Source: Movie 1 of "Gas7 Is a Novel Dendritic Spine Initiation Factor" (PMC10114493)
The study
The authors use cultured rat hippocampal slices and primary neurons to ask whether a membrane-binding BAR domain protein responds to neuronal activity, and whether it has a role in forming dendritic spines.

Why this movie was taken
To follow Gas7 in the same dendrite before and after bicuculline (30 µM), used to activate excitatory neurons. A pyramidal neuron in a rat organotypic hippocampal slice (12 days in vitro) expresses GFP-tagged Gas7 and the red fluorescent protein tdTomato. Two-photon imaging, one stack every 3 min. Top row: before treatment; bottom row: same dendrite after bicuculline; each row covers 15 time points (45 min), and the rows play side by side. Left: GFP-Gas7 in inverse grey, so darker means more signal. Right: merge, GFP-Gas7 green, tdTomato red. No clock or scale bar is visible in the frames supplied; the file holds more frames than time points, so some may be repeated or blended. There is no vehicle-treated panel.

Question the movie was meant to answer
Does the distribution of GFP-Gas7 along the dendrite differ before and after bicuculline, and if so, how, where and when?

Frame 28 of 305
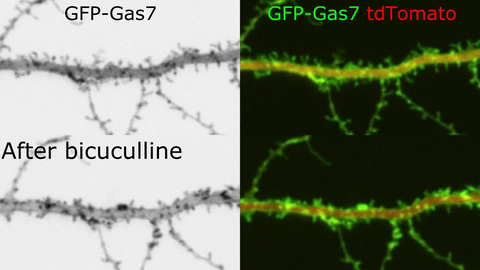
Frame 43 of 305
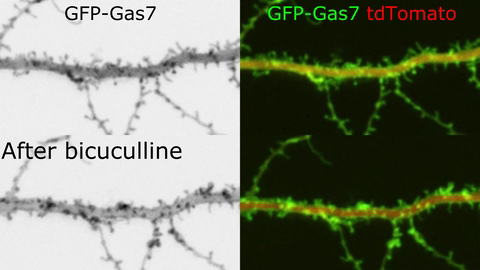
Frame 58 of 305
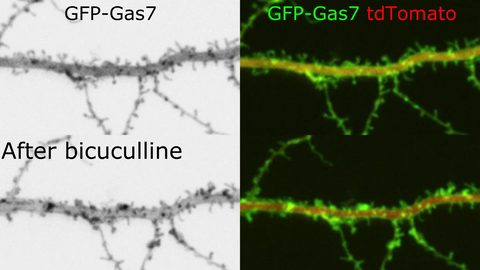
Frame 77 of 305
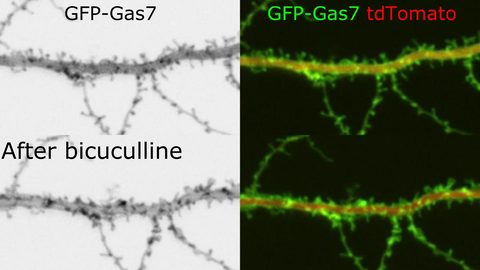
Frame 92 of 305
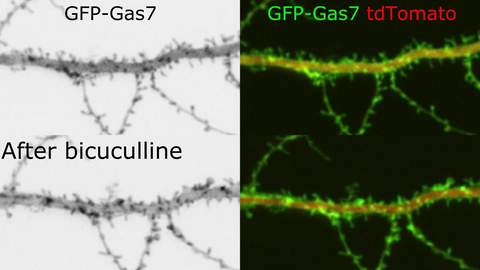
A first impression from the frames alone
One shaft-edge site repeatedly loads and unloads Gas7, changing from a broad patch to a round head. Seen: a dense Gas7 patch appears within one stack step (by frame 18) where only a weaker streak lay before. It loosens around frames 92-121, narrows to a knob by frame 134, is a bright round head at about frames 189-225, pales at 232-241, partly recovers at 249-266 and is faint by 274-283. There is little matching tdTomato, so a gain in volume is an unlikely cause. No untreated shaft-edge site shows this cycle. Inference: a local membrane or actin scaffold outlasts each load of Gas7, as a hotspot would, and the compaction to a round head could be a stubby spine precursor or an endocytic or macropinocytic cup. No outgrowth follows, so if it is a precursor it seems to fail here.

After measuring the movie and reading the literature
One dendrite spot gathers Gas7 protein twice
In one nerve cell given a drug that excites neurons, one spot on the edge of a branch gathered the membrane-binding protein Gas7, lost most of the excess, gathered it again as a smaller dot within about 0.4 micrometres of the first and lost it again over about an hour, without growing a visible spine.

Not tested, and not testable from these files: whether one structure persists between loads (needs z-stacks), what holds it (needs an actin or membrane marker) and whether bicuculline matters (needs vehicle-treated slices).

Gas7 binds membranes and is proposed to build platforms from which spines grow. The first reader saw one place on a dendrite's upper edge gain, lose and regain Gas7 after bicuculline. I confirm this at 1 site in 1 dendrite. The movie holds 20 images per row, not the captioned 15, about 3 min apart by matching to Fig 1C. After registration the spot is 1.8 times the shaft at 3 min, 2.5 at 6-9 min, 1.55 at 33, 2.2 at 42 and 1.2 at 60. The third rise is doubtful. The spot narrows from about 1.1 um to 0.5-0.7 um, which is the microscope's resolution, so its roundness means little.

For a real, local change: the edge profile varies most here (SD 0.47; untreated maximum 0.13), with little relation to other bright edge spots (r 0.23). Depth drift is obvious but nearly one-way. Against: in a fixed box the second load is small, 0.92 to 1.08; a blind search ranks three treated places above this one, and all 12 listed exceed the untreated best.

Two parts of the first reading change. A low arched bump lay at about this place before the drug, which suits a lasting scaffold but also an existing protrusion changing shape. And tdTomato cannot exclude a volume change: red follows green at the site (slope 0.54) as in all off-shaft processes (0.51).

In Movie 2, 1 edge cluster drops from 2.2 to 1.2 and returns to 2.2; its width was not measured. Movies 3 and 4, without bicuculline, gave equal or higher automatic scores; the 4 of 12 I viewed were moving filopodia or a broad band, so absence without drug is not shown.

The source paper shows this spot unmarked in Fig 1C and stops at 27 min, before the second load. It describes broad and stubby-like clusters as alternative precursors. ArhGAP44 work describes dendritic nodes where formation is initiated or aborted; GAS7b patches in HeLa cells become holes.

My reading is repeated Gas7 recruitment to one raised site without visible outgrowth (about 50%), with shape change of an existing protrusion as main rival (about 30%).

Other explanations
1. An existing stubby spine, folded filopodium or ruffle changes shape, tilt or volume in projection. About 30%. FOR: the bump precedes treatment, axial resolution is about 3.5 um, and narrowing starts at 15 min, before the trough. The first reader's case against volume fails: red at the site follows green in time (r 0.94, slope 0.54) as it does across off-shaft processes (r 0.90, slope 0.51). This may be bleed-through or true filler, so red cannot settle it. AGAINST: the rise happens in one step with neighbours in place.
2. Two neighbouring clusters under 0.5 um apart, loading in turn. About 13%. FOR: the 4-px shift and two-lobed first patch. AGAINST: a continuous dark track between loads in the kymograph, though at 6-px resolution this is weak.
3. An endocytic, macropinocytic or phagocytic-type cup. About 4%. FOR: GAS7b patches at HeLa ruffles turn into holes. AGAINST: no hole, no uptake marker.
4. Depth drift or display artefact as the whole cause. About 3%. Drift is real but nearly one-way.
Whether bicuculline causes the cycling cannot be told: drug, perfusion, elapsed time and drift change together.

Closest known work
PMC10114493 (opened; nearest): the source paper. Same: Gas7 clusters grow after bicuculline, are called hotspots, come in broad and small forms. Differs: population totals and successful outgrowths. Left as new: one site followed through two loads, broad then compact, without outgrowth.
PMC4381785 (opened, passages): ArhGAP44. Same: actin patches precede filopodia, and dendritic nodes are sites where formation 'is either initiated or aborted'. Differs: another BAR protein, no reload in the passages read.
PMC6802115 (opened, passages): GAS7b in HeLa cells and macrophages. Same: sheet-like patches at ruffles change into holes. Differs: not neurons, no cycling at one site in the passages read.
PMC8468246 (opened, passages): review naming GAS7 as a candidate and MIM proto-protrusions. No such dynamics in the passages read.
PMC9998662 (opened, passages): EVL and MIM/MTSS1 in dendritic filopodia; tip dynamics, no Gas7 seen.
PMC6669925 (not opened, abstract only): dendritic-shaft actin patches.

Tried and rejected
'Little matching tdTomato, so volume is unlikely': rejected. 'No untreated site cycles': true only for the untreated row of this movie (best 0.40), while 12 listed treated places exceed that. Round head as a shape: not resolvable. Third load at 48-54 min: weak once divided by shaft signal. Dendrite-wide brightness swing: r 0.23. Drift: does not fit. Endocytic cup: no evidence here. Four of 12 automatic hits in Movies 3 and 4 rejected by eye; eight not viewed. Movie 2's list also contained one hit near the drawn arrow, not used. Thresholded cluster area outside the site was not used, since the rising core drives it to zero late.

